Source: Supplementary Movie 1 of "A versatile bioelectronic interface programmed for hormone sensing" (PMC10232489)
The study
The authors build a hormone sensor by growing engineered human embryonic kidney (HEK-293T-derived) cells on a gold electrode coated with carbon nanotubes and poly-L-lysine. The cells overexpress a receptor for the hormone of interest, and hormone levels are read electrically using a ferricyanide/ferrocyanide redox couple in the medium.

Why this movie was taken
It is a check on the state of the cells on the chip during an electrochemical experiment. The cells are HEK INS-1, a stable monoclonal line expressing the human insulin receptor and a synthetic signalling cascade; the line also carries mRuby and iRFP labels. They were stained with a live-dead kit. Left panel: calcein-AM (green, live cells). Right panel: ethidium homodimer-1 (red, dead cells). The two panels are taken to be the same field in two channels. One frame every 5 min, 7 frames, clock printed from 0 to 30 min. Scale bar 10 µm. Whether insulin was present, and when the measurement was applied, is not stated.

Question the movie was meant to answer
Does the live or dead staining of the cells on the chip change over the course of the electrochemical experiment?

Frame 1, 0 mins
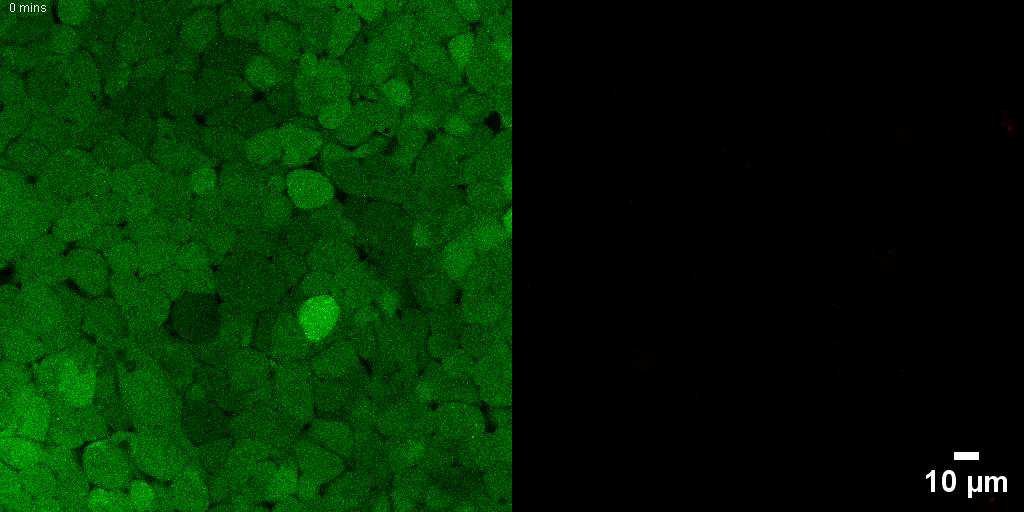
The HEK INS-1 cells form a nearly confluent layer on the chip, pressed against one another with only small dark gaps at their corners. Each cell carries the human insulin receptor, a membrane tyrosine kinase that insulin binding activates, feeding here into a synthetic cascade. The electrode reads the layer through ferricyanide/ferrocyanide, whose charge and hydrophilicity keep them from crossing intact cell membranes (PMC11966090), so the sensor needs living, sealed cells.

The two dyes test that seal. Esterases inside the cell cut calcein-AM into charged calcein, which an intact membrane retains; ethidium homodimer-1 enters only through a breached membrane and brightens on binding nucleic acids. Damage from the redox couple or applied potential should therefore drain calcein and light up nuclei.

At 0 min almost every cell holds calcein throughout its body, so esterases are working and membranes are closed. Ethidium shows only a few faint specks, the clearest in a cell-free gap at the field edge and another near a corner, with no clearly stained nucleus, and mRuby evidently adds little to this channel at these settings. Calcein level varies: one rounded cell is about twice as bright as the typical cell, probably because it is thicker or loaded more dye, and another about 50 µm away has only about 60% of the typical level. Without ethidium in its nucleus, that dim cell more likely loaded less, exported dye or lies partly out of focus than died, though early leakage remains possible.

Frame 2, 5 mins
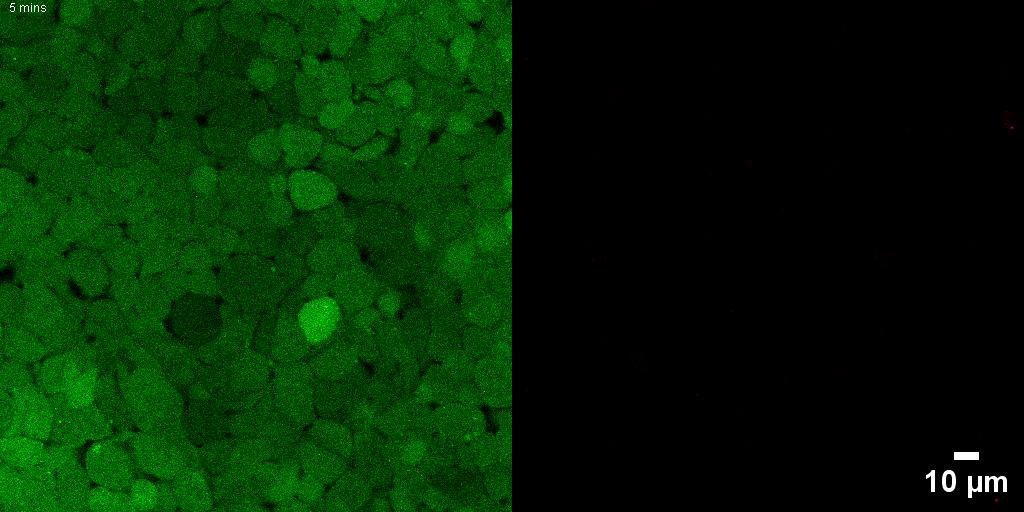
The HEK INS-1 layer keeps its membranes sealed over these 5 min: nearly every cell still holds calcein at about its starting level, and no nucleus has taken up ethidium. A breached cell would usually lose calcein within minutes, so the steady signal argues against abrupt membrane damage, though not against slower stress that leaves the membrane intact.

The dim cell is a useful test. It keeps its rounded outline and a calcein level still above that of the empty gaps beside it, with no ethidium in its nucleus, which weakens the early-leakage reading and favours low loading or dye export. The very bright cell also holds its dye. Cells shift slightly against one another and some borders look sharper, probably from ordinary membrane and cortical movement, or a small change of focal plane; neither suggests detachment or an insulin response.

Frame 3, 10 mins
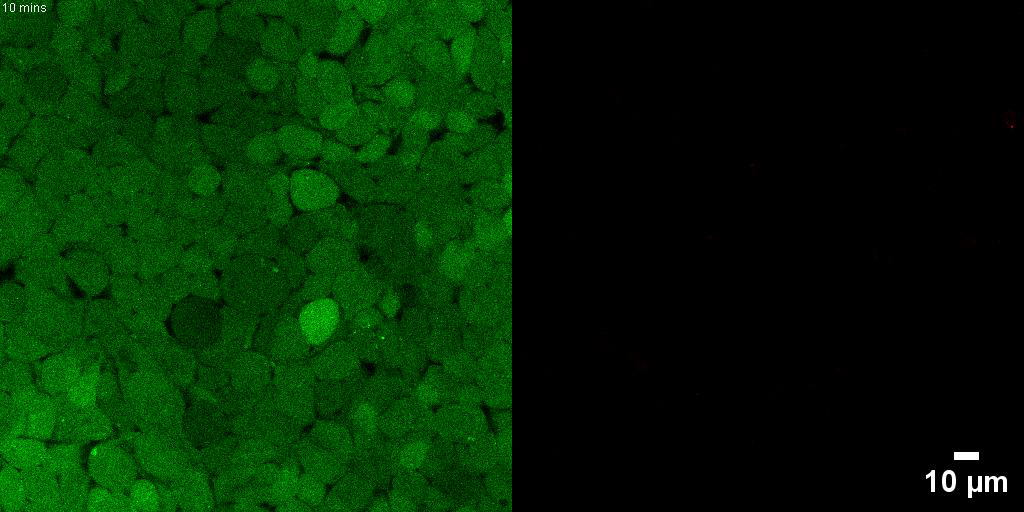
The HEK INS-1 layer stays sealed through 10 min: the cells keep their calcein, and ethidium still labels no clear nucleus. Of the two early ethidium specks, the one in the gap at the field edge remains while the one near the corner is gone. A dead nucleus attached to the chip and in focus should not lose its stain in 5 min, so that speck was more likely loose debris or material that left the focal plane. The dim cell remains dim without losing more dye or gaining ethidium, so its low calcein looks like a lasting property of that cell rather than a leak in progress.

Calcein-bright dots mark a few cells. A small group shows among the small cells beside the very bright cell, while a cluster inside another rounded cell, present since the start, has drawn together into one brighter spot. The cluster stays with its cell, so it is probably a group of vesicles that collect dye; the new dots could be vesicles too, or small blebs or fragments, and a slight focal shift could have brought them into view. The cells around them keep their dye, so the dots are not evidence of death. Neither dye reports insulin receptor activity, so signalling could change unseen here.

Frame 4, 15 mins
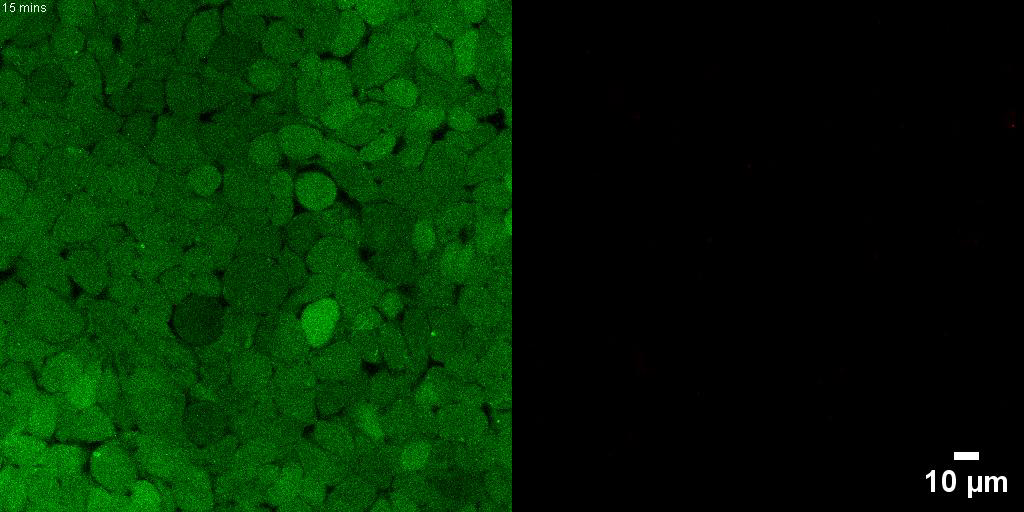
The HEK INS-1 layer remains sealed almost everywhere at 15 min: calcein fills the cells, the dim cell included, and ethidium still marks no clear nucleus, only the speck in the gap at the field edge. One exception begins among three adjoining cells: a small calcein-poor spot of about 14 µm² now sits at their junction, where dye was present at the start. The cells may be parting there, or a small cell or process may be retracting or losing dye; no clear ethidium marks it, so death is not shown.

The clearest shape change is in the bright rounded cell above the very bright one. Its profile shrinks by about a quarter and becomes more circular, its calcein weakens slightly, and the gap separating it from its neighbours widens. Cortical actomyosin contraction with loosened adhesion could do this, as in mitotic rounding or a local retraction. Gaps are slightly wider across the layer too, however, so the focal plane may simply now cut these cells at a different height. The very bright cell meanwhile becomes more elongated and dims by about 7%. Both cells keep most of their dye and gain no ethidium, so neither has ruptured.

The dots beside the very bright cell are largely gone, and an isolated one appears farther off. Such short-lived dots fit mobile vesicles or drifting fragments better than progressive blebbing of one dying cell.

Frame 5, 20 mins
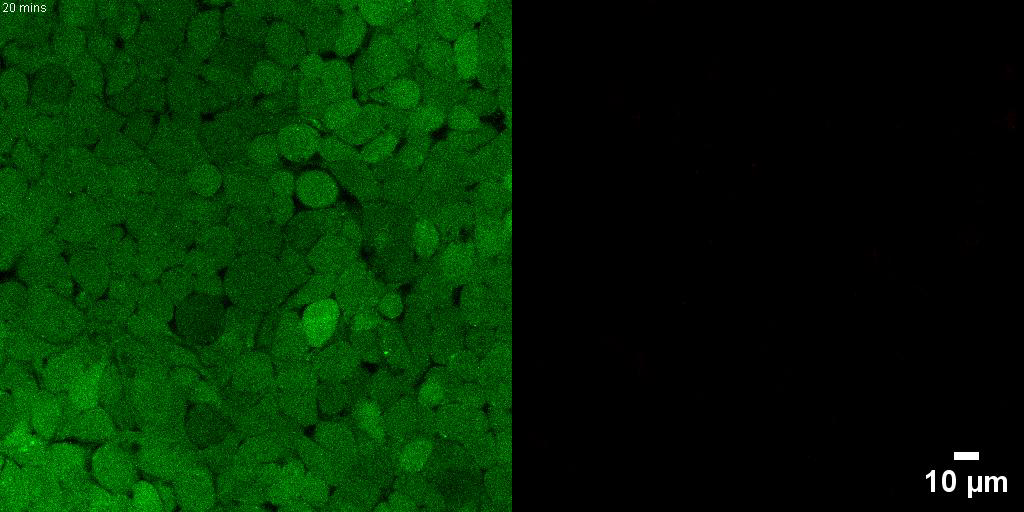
The HEK INS-1 layer still shows no sign of widespread membrane failure at 20 min: calcein stays in the cells, and ethidium marks no clear nucleus. The ethidium speck in the gap at the field edge has now almost vanished. A dead nucleus in focus should stay stained, because ethidium homodimer binds nucleic acid tightly, so the speck was more likely debris or material that has drifted or left the focal plane.

The small calcein-poor spot at the junction of three cells persists at about the same size, so it is not a one-frame flicker, but it has not spread and no clear ethidium marks it. The rounded cell above the very bright one keeps its circular outline and most of its dye. It has neither shrunk appreciably further nor divided, which argues against ongoing collapse but cannot separate mitotic rounding from a changed focal height. The dim cell and a second, less dim one below it keep or slightly raise their levels, which argues against leakage.

Calcein dots have again changed places, with a new cluster in a bright cell near the corner of the field, consistent with mobile vesicles or fragments. Small changes in the gaps suggest ordinary cell movement or slight refocusing.

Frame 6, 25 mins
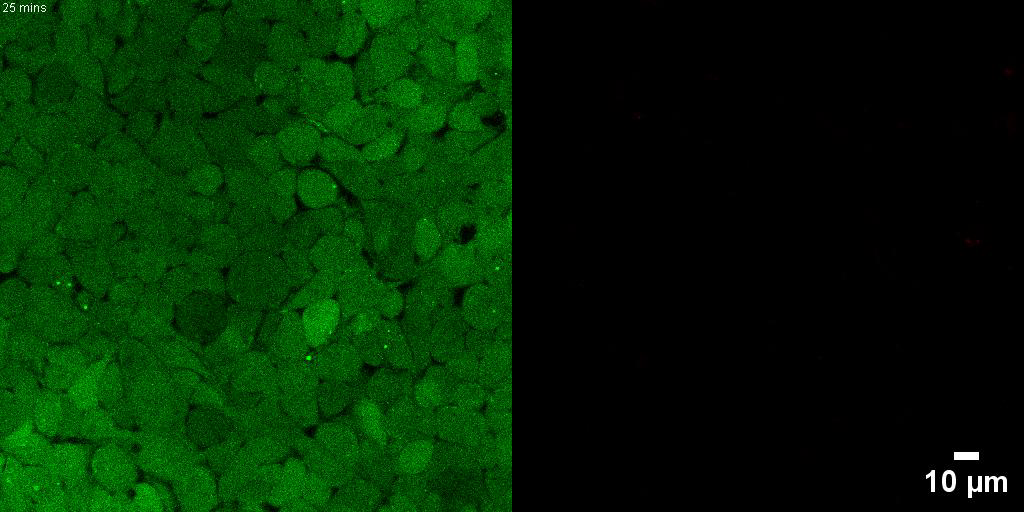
The HEK INS-1 layer still holds its calcein at 25 min, including in the dim cells, so there is no sign of widespread membrane failure. The main change is local. The small calcein-poor spot at the junction of three cells opens into a round hole about 7 µm across, roughly three times its previous area, and a pair of faint ethidium specks appears at its rim. Gaps elsewhere do not widen, so refocusing alone explains the hole poorly. The specks are far smaller than a nucleus and the adjoining cells keep their dye. A small cell or fragment that died and withdrew would fit, as would debris or nucleic acid exposed as the cells part; an out-of-focus dead cell is possible.

A second ethidium speck appears at the field edge, about 20 µm from the earlier one, and coincides with a small calcein dot. It is therefore a new site, perhaps a fragment that still holds some dye. A third, fainter speck lies elsewhere in the layer.

Calcein-bright dots are more numerous, with one just below the very bright cell, one at the rim of the rounded cell and a cluster farther away. The brightest of these carry no ethidium. They could be dye-collecting vesicles or shed fragments; their host cells have not emptied. The rounded cell keeps its small, rounded profile and shows no division.

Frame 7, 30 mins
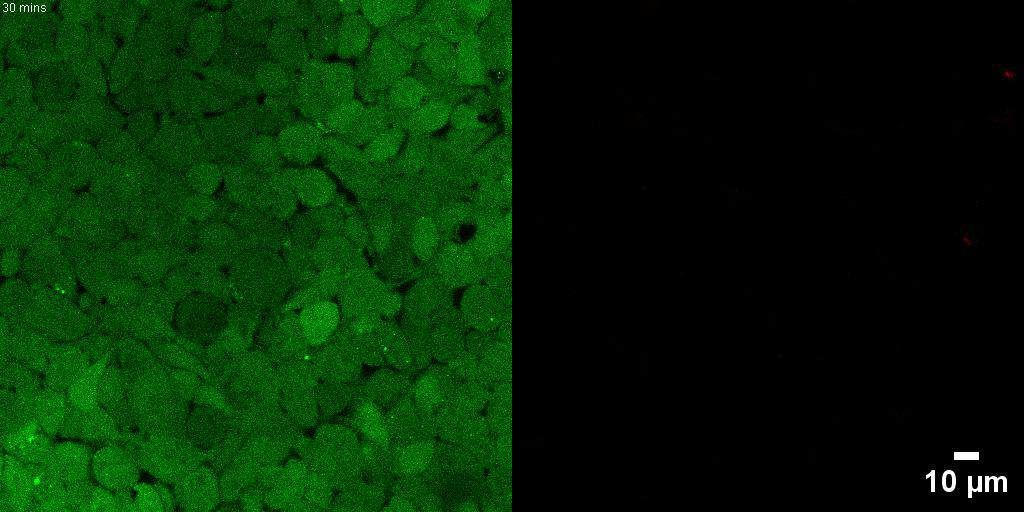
The HEK INS-1 layer ends the 30 min with its membranes almost entirely sealed: nearly every cell, including both dim ones, still holds calcein, and no whole nucleus takes up ethidium. The dim cells have slightly more calcein than at the start, so they probably began with less dye rather than leaking it.

Ethidium has strengthened at two sites, the newer speck at the field edge, most of all, and the one at the rim of the round hole. Each is about 4 µm across, well below nuclear size. The hole has widened only slightly, and a small calcein-poor patch has now opened around the edge speck too. Debris or a nuclear fragment from an already dead cell fits best; one or two new deaths, or refocusing, remain possible. The third, fainter speck has weakened.

The very bright cell becomes rounder. It has dimmed by about 16% over the movie, yet still holds far more dye than its neighbours and gains no ethidium. The previously rounded cell loses its circular outline and presses against a neighbour without dividing. Reversible cortical change or refocusing now explains that cell better than mitosis. The layer thus shows no widespread acute death, but these dyes cannot reveal sublethal stress or insulin signalling.

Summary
HEK INS-1 cells carry the insulin receptor and a synthetic signalling cascade. The electrode reads the layer through ferricyanide/ferrocyanide, so damage from the probe or applied potential could compromise the sensor. Living cells cut calcein-AM into calcein and retain it behind intact membranes, whereas ethidium enters breached cells and binds nucleic acid.

Over 30 min the nearly confluent layer kept its calcein, and no whole nucleus stained. Two early ethidium specks disappeared or nearly so, one by 10 min and the other, in a gap at the field edge, by 20 min. A bright cell rounded around 15 min and lost its circular outline by 30 min without dividing. Calcein-bright dots were present from the start and the bright ones became more numerous by 25–30 min. A calcein-poor spot appeared at a junction of cells by 15 min, stayed small at 20 min, and by 25 min had opened into a round hole about 7 µm across with ethidium at its rim. A second late ethidium site arose at the field edge, about 20 µm from the early speck. Both late sites strengthened by 30 min.

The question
The movie answers mostly for acute membrane failure. Live staining is preserved: mean calcein across the layer changes by only about 2%, upward, and among several hundred places followed through the layer only the hole changed from clearly filled to empty. Individual levels do shift, the brightest cell losing about 16% and two dim cells gaining about 20%. Dead staining rises slightly, at two sub-nuclear sites that are faint at 25 min and clearer at 30 min, so it is not strictly absent. Widespread acute membrane failure is unlikely, but one or two local deaths are possible. In other human cell lines, ferri/ferrocyanide above 1 mM lowered viability over hours, and its authors expected exposures near 30 min to be harmless at the concentrations they reported (PMC11966090); the concentration here is not given. The movie cannot attribute these changes to electrochemistry, because measurement timing is unstated and there is no unmeasured or killed-cell control. One field, low ethidium display levels and possible focal shifts limit sensitivity, and later death would be missed.

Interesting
1. Both late ethidium sites lie at or beside calcein-poor spots that were not evident at 0 min. At the hole, calcein falls first, by 15 min, and clear ethidium follows at 25 min. They could mark a dying or extruded cell, or debris exposed as neighbours separate. Confidence is moderate in the order, low in the cause. Z-stacks with a nuclear dye and annexin V, followed for hours with and without the potential, would distinguish these.

2. Calcein levels become more alike: the brightest cells dim and the dimmest brighten while the layer mean holds. Wild-type HEK293 cells are coupled by connexin 43 and 45 gap junctions (PMC11346430), so dye passing between cells could probably do this. Continued loading, dye export, shape change or overlapping out-of-focus light are alternatives; uniform bleaching would not brighten dim cells. Confidence is moderate in the narrowing, low in its cause. Gap-junction inhibitors and photobleaching recovery would test it.

3. Several calcein dots hold nearly the same places from 25 to 30 min, and one cluster stays inside a single rounded cell from 0 to at least 15 min. This favours attached or intracellular structures over freely drifting debris, though other dots come and go. The brightest late dots carry no ethidium. They may be endosomes, lysosomes or blebs. Confidence is moderate that some persist, low on identity. Lysosome and membrane markers, with and without insulin or redox probe, would test this.

